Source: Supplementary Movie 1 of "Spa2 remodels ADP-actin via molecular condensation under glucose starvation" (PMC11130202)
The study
The authors remove glucose from living budding yeast, or block its use with a drug, to disturb the cell's energy supply. They film the actin cables (thin bundles of actin filaments) and look for proteins that control them under these conditions.

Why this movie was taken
It compares the basic response to glucose starvation in three strains, side by side. Left: wild type. Middle: hxk2Δ, lacking the major glucose kinase. Right: cbp2Δ, which cannot splice the cytochrome B pre-RNA and is defective in respiration. All carry Abp140-3×GFP, an actin-binding protein that marks actin cables; it is shown in grey, brighter meaning more signal. Living cells were held on coated coverslips and imaged by spinning disc confocal microscopy. The printed clock runs from 00:00 to 30:00 (min:s) over 13 frames, so about 2.5 min apart if evenly spaced. It is not stated exactly how 00:00 relates to the medium change. Scale bar 2 µm.

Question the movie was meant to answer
Do the actin cables change during 30 min of glucose starvation, when, and does this differ between the three strains?

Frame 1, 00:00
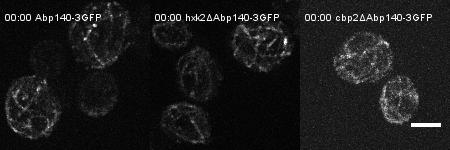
Yeast cells build actin cables as bundles of formin-nucleated filaments, with Bni1 acting at the bud tip and Bnr1 at the bud neck. Tropomyosin stabilises the cables, and myosin V carries vesicles and organelles along them toward the bud. In growing cells cables turn over within about a minute: formins add ATP-actin while cofilin and its partners sever older filaments, so a lasting network reflects a balance that depends on energy supply. The strains start with different supplies. Wild type ferments glucose and represses respiration. hxk2Δ lacks the main glucose kinase, but losing Hxk2 also lifts glucose repression, so these cells already lean on respiration [PMC13409950]. cbp2Δ cannot make cytochrome b, so it should have no respiratory fallback when glucose goes.

At 00:00 all three strains have cables. Abp140 marks curving bundles under the cortex and across the brighter wild-type cells, and a similar mesh in hxk2Δ, so neither defect has abolished cable assembly. In cbp2Δ the cables look shorter and more broken, but the noisier image could account for that. The lowest hxk2Δ cell tapers to a point where a long cable ends, perhaps a bud site; polarity is hard to judge elsewhere. The two faint wild-type cells may be out of focus or low in marker. If starvation has already begun, it has not yet removed the cables.

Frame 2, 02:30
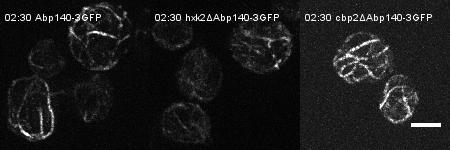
Wild-type and cbp2Δ cells have gathered a fine cable mesh into fewer, longer and more heavily labelled bundles, keeping their cable actin rather than losing it, while hxk2Δ cells have hardly responded. In cbp2Δ, Abp140 now marks thick cables running across much of the larger cell and curving along the smaller one. The bright wild-type cells do much the same, with long cables along the cortex and across the interior. The contrast of the strongest cables roughly doubles in both strains. In hxk2Δ it stays level in the largest cell and falls in the lowest, whose long interior cable is shorter and fainter.

A sudden ATP shortage that slows severing, so that older filaments survive and bundle, would fit. In a companion film of the same strains, an ATP sensor's ratio halves in most wild-type cells by 02:30, drops by a fifth to a third in cbp2Δ and does not move in hxk2Δ. Earlier work found that rapid glucose depletion immobilises myosin V on stabilised cables. New assembly, more Abp140 binding or a focus shift could also contribute, and 2.5 min exceeds normal cable lifetime, so these may not be the same cables. Since cbp2Δ responds, the bundling itself probably does not require respiration. Its clear cables now, in similar noise, suggest its earlier broken look was not just noise.

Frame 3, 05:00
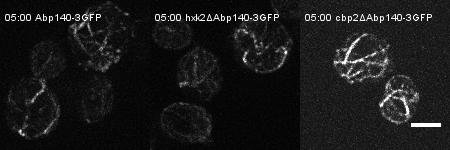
Wild-type and hxk2Δ cells are still relocating their cables, whereas the smaller cbp2Δ cell now shows slower turnover. Two of its cables keep nearly the same course, one arching across the cell and the other along its side, which is long for structures that normally turn over in about a minute. Rebuilding along the same path could look alike. The larger cbp2Δ cell still rearranges: its looped cables are gone, while long, thick ones run at new angles.

Wild-type cells keep thick bundles but in new places. The lower one has lost its straight interior cable and most of its cortical outline, yet carries a thick cable from the cortex into the interior and another along its side; the upper one has shorter, angled segments and clumps. In hxk2Δ the bundling is modest and uneven: the largest cell has thick cortical cables, the middle one an interior cable and a bright clump, and the lowest has lost its interior cable and keeps a rim. This probably reflects severing and formin assembly continuing at uneven rates, though a focus shift could contribute. Cable actin persists in all three strains, and only wild type and cbp2Δ have thickened their cables clearly.

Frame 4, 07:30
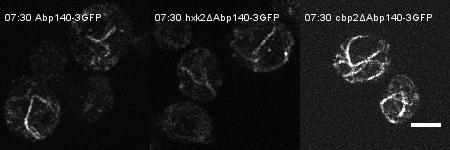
The wild-type and hxk2Δ cells are still replacing their cables, while the cbp2Δ cells start to keep theirs, shifting them more than rebuilding them. In the lower wild-type cell, the short segments and bright cortical bundle have given way to one long, bent cable through the interior, so wild-type cells can still build or bundle long cables. The upper one keeps little beyond a bent cable and a faint mesh. In hxk2Δ, the largest cell has largely swapped its thick cortical cables for a straight one across the interior, and the middle cell has crossing interior cables at new angles.

The larger cbp2Δ cell keeps a thick arching cable and an oblique one that meet at one end, now forming a V that has moved inward from the cortex. The smaller cell's arched cables now curve into a near-ring, perhaps bent around the vacuole. Without respiration ATP may stay low and slow both severing and assembly, but with two cells this is a guess. Dimming in wild type could reflect bleaching or focus as well as cable loss.

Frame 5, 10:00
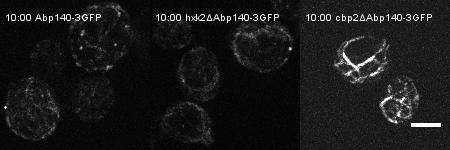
The wild-type and hxk2Δ cells have now taken apart most of their long cables, while the cbp2Δ cells keep theirs. In the lower wild-type cell the long bent cable has gone, leaving a fine mesh and short cortical segments, with cable contrast back to its starting level; the upper cell has lost its bent cable and shows scattered spots, perhaps cable fragments or actin patches. The hxk2Δ cells have lost their straight and crossing interior cables, with Abp140 now mostly in a thin cortical rim. That rim is clearer in the lowest cell, so uniform bleaching cannot explain the change, though focus could contribute.

In cbp2Δ, the larger cell's two thick cables still meet in a V, and the smaller cell keeps its near-ring. In the companion ATP-sensor film, wild-type cells have by now regained about two-thirds or more of their starting ratio, while cbp2Δ cells stay at roughly half to three-quarters and keep no upward trend. Returning ATP, probably from respiration, may therefore restart the severing that clears bundles in wild type, while turnover stays stalled in cbp2Δ. The hxk2Δ cells never made strong bundles, so their loss here probably reflects ordinary turnover.

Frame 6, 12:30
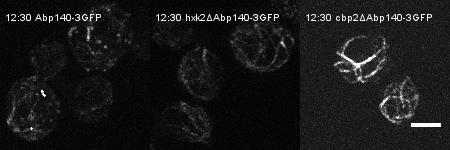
The hxk2Δ cells have cables again, within 2.5 min of having shown mainly a rim. The largest carries several long, curved cables across its interior, the middle one a cable along its length, and the lowest a set of roughly parallel strands running toward its tapered end. Formins are probably still nucleating filaments, although cables drifting back into focus could look similar.

Wild-type cells have recovered less: the upper one has a short, thick bar and scattered spots, and the lower one a modest bundle at its cortex within a weak mesh. The two brightest points in the lower cell are probably detector spikes.

In cbp2Δ, the larger cell keeps its thick V, but the junction has become rounder and one arm has swung outward and straightened, so the bundles persist while still being able to move or bend. Two fine strands now run side by side from the junction to the nearby cortex. The smaller cell keeps its near-ring, loses some bright interior pieces and gains a thin cable leading away from the ring. Turnover there is probably slowed rather than stopped.

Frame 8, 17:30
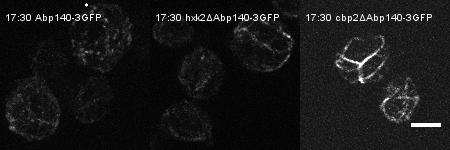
The cbp2Δ cells now keep the same cable layout from frame to frame, while wild-type and hxk2Δ cells keep replacing theirs within a few minutes. In the larger cbp2Δ cell the V, present since 07:30, has turned into a Y: the two fine strands between its junction and the cortex have drawn together into a single stem. Side-by-side cables probably zip up as crosslinkers such as fimbrin bind them, so bundling goes on even where turnover is slow. The curved cortical cable beside the V and a small side loop remain. The smaller cell keeps most of its ring, but the thin cable leading away has frayed into pieces, so some loss or movement continues there.

In hxk2Δ, the largest cell has swapped its curved interior cables for a straight one plus cortical bundles. At 15:00 the lowest had strands converging on a small projection at its tapered end, as cables do toward a bud, then it kept mainly a rim. Wild-type cells also formed long cables and lost them again, leaving mesh and spots that could be fragments or actin patches.

Respiration probably supplies enough ATP for both formin-driven assembly and severing, and its loss slows both.

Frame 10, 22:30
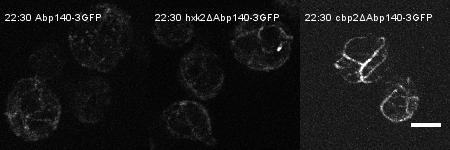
The larger cbp2Δ cell keeps its thick cables but shifts actin among them, while wild-type and hxk2Δ cells keep reshaping theirs. The stem of its Y brightens by about 40% as one arm dims by about 30% and the cell as a whole by about a tenth, so bleaching cannot explain the gain. Stem and opposite arm are becoming one continuous cable. Filaments probably slide or zip into the stem, though tilting into focus could add to it. The thinner cable beside it has straightened and faded, so stable bundles can still be pulled or bent. In the smaller cell the flat upper cable has given way to a rounder, peaked outline, and many pieces outside and within the ring have cleared. Slow severing of loose filaments, sparing bundled ones, could explain this, as could movement of an organelle such as the vacuole.

In hxk2Δ, the largest cell lost its straight cable, then formed a ring with a bright clump, perhaps cables bent around a vacuole. The lowest made a deeply curved cable, then kept mainly a rim. The lower wild-type cell exchanged a bright bundle near its cortex for interior cables. Assembly and loss therefore probably continue in both strains, although focus shifts could contribute.

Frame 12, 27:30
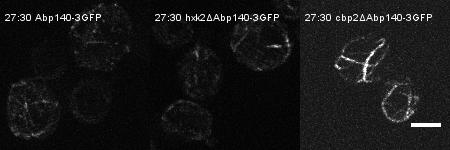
The larger cbp2Δ cell is slowly losing its thin cables while its thickest one survives, whereas wild-type and hxk2Δ cells still replace whole cables within minutes. In that cbp2Δ cell the stem and one arm of the Y have become a single smooth curve, now its brightest cable, and the other arm joins it from the side at steady brightness. The cortical arch and the thinner cable beside the stem have faded by a fifth to a third and become patchy, more than the cell's overall dimming of about 6%, so bleaching alone is unlikely. Dense bundling probably shields filaments from cofilin, although focus drift could also remove thin cables first. The smaller cell keeps its ring, now narrower and more beaded.

The lower wild-type cell formed a long diagonal cable and lost it again, leaving short interior pieces and a cortical bundle, while the upper one gained a thin straight cable. In hxk2Δ, the largest cell's ring opened into a bent arc and then gave way to a short bar reaching inward from the cortex. Formins therefore probably remain active in both strains late in starvation. This fits respiration sustaining turnover: in the companion ATP-sensor film, wild type has recovered most of its starting ratio by this time and cbp2Δ has not.

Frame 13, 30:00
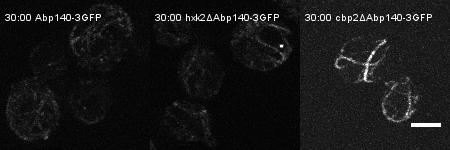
The cbp2Δ cells end the 30 min with their thickest cables preserved, while wild-type and hxk2Δ cells are still replacing theirs. In the larger cbp2Δ cell the long cable built from the stem and one arm persists, but the other arm has lost about a quarter of its brightness and appears to cross it, its small side loop has opened into a hook, and the fine cables around it are fainter. The main bundle survives, then, yet its side connections weaken or bend. The smaller cell keeps its ring as a teardrop and has lost much of the strand inside it.

The largest hxk2Δ cell has swapped its short bar for long curved cables across the interior and along the cortex. Its isolated square spot is probably a detector artefact. The upper wild-type cell has replaced its straight cable with several fine curved ones, and the lower one has rearranged its interior pieces.

Respiration therefore probably sustains turnover during starvation. Without it, low ATP could slow formin assembly and cofilin severing; other work found ATP dropping to nearly undetectable levels in starved cbp2Δ [PMC4811765]. Cytosolic acidification may contribute, though nothing here reports it. With two cbp2Δ cells this remains tentative.

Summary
Formins assemble yeast actin cables, tropomyosin stabilises them, and cofilin severs older filaments. ATP fuels this cycle, which normally renews cables within about a minute.

At 00:00 all three strains carry cables, mostly as mesh. By 02:30 wild-type and cbp2Δ cells gather them into thick bundles; hxk2Δ cells do so little, with a few thicker cables at 05:00–07:30.

The strains then diverge. Wild-type bundles keep moving, and from 10:00–15:00 most are gone, leaving mesh, spots and brief cables. hxk2Δ cells keep changing their layout throughout. In cbp2Δ, the larger cell holds a thick V from 07:30; two strands then zip into a stem, which merges with one arm into the brightest cable. The smaller keeps a changing ring from about 07:30.

Low ATP probably stalls turnover and lets filaments bundle, and respiration ends the stall. In a companion ATP-sensor film, the ratio halves in most wild-type cells by 02:30 and largely recovers by about 20 min. It shows no sudden fall in hxk2Δ, which already leans on respiration [PMC13409950], and stays low in cbp2Δ.

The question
Yes, cables change, and the strains differ in size and duration of the change. Cable contrast about doubles in wild type and cbp2Δ by 02:30 but not in hxk2Δ. It returns to its starting level in wild type by 15:00. In cbp2Δ thick bundles stay (12:30, 22:30, 30:00), and from 12:30 the larger cell's pattern barely changes between frames.

Only a few cells are shown, two of them cbp2Δ, with no fed control. Sampling every 2.5 min cannot measure normal turnover. Signal in every strain falls by about half, and the cbp2Δ panel is displayed brighter, so brightness cannot be compared between strains. The sensor was filmed in other cells. Other respiratory-deficient (rho0) cells lost cables within 15 min of starvation [PMC5349148], so persistence may depend on the strain or conditions.

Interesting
1. In the larger cbp2Δ cell, the stem about doubles in brightness between 10:00 and 25:00 while thin cables lose about two-thirds. Filaments may zip into one bundle that resists cofilin. Redistribution is fairly sure, the cause is not. The polarisome scaffold Spa2 lies along thick cables in a companion film of early starvation and could crosslink them. Bleached marks on cables, with spa2 or fimbrin mutants, would test this.

2. Cables form a long-lived ring in the smaller cbp2Δ cell and a brief one in hxk2Δ (22:30), each about 2 µm across. Both strains show a dark, vacuole-like space of similar size in the sensor film, so cables may bend around the vacuole. Confidence is low without an organelle marker; a vacuole dye would show whether both change together.

3. Wild-type bundling is transient, and its loss coincides with ATP recovery in the companion film. Confidence is moderate for the change, low for the cause. Filming sensor and cables in the same cell, with antimycin added before or after 5 min, would test whether respiration dismantles the bundles.

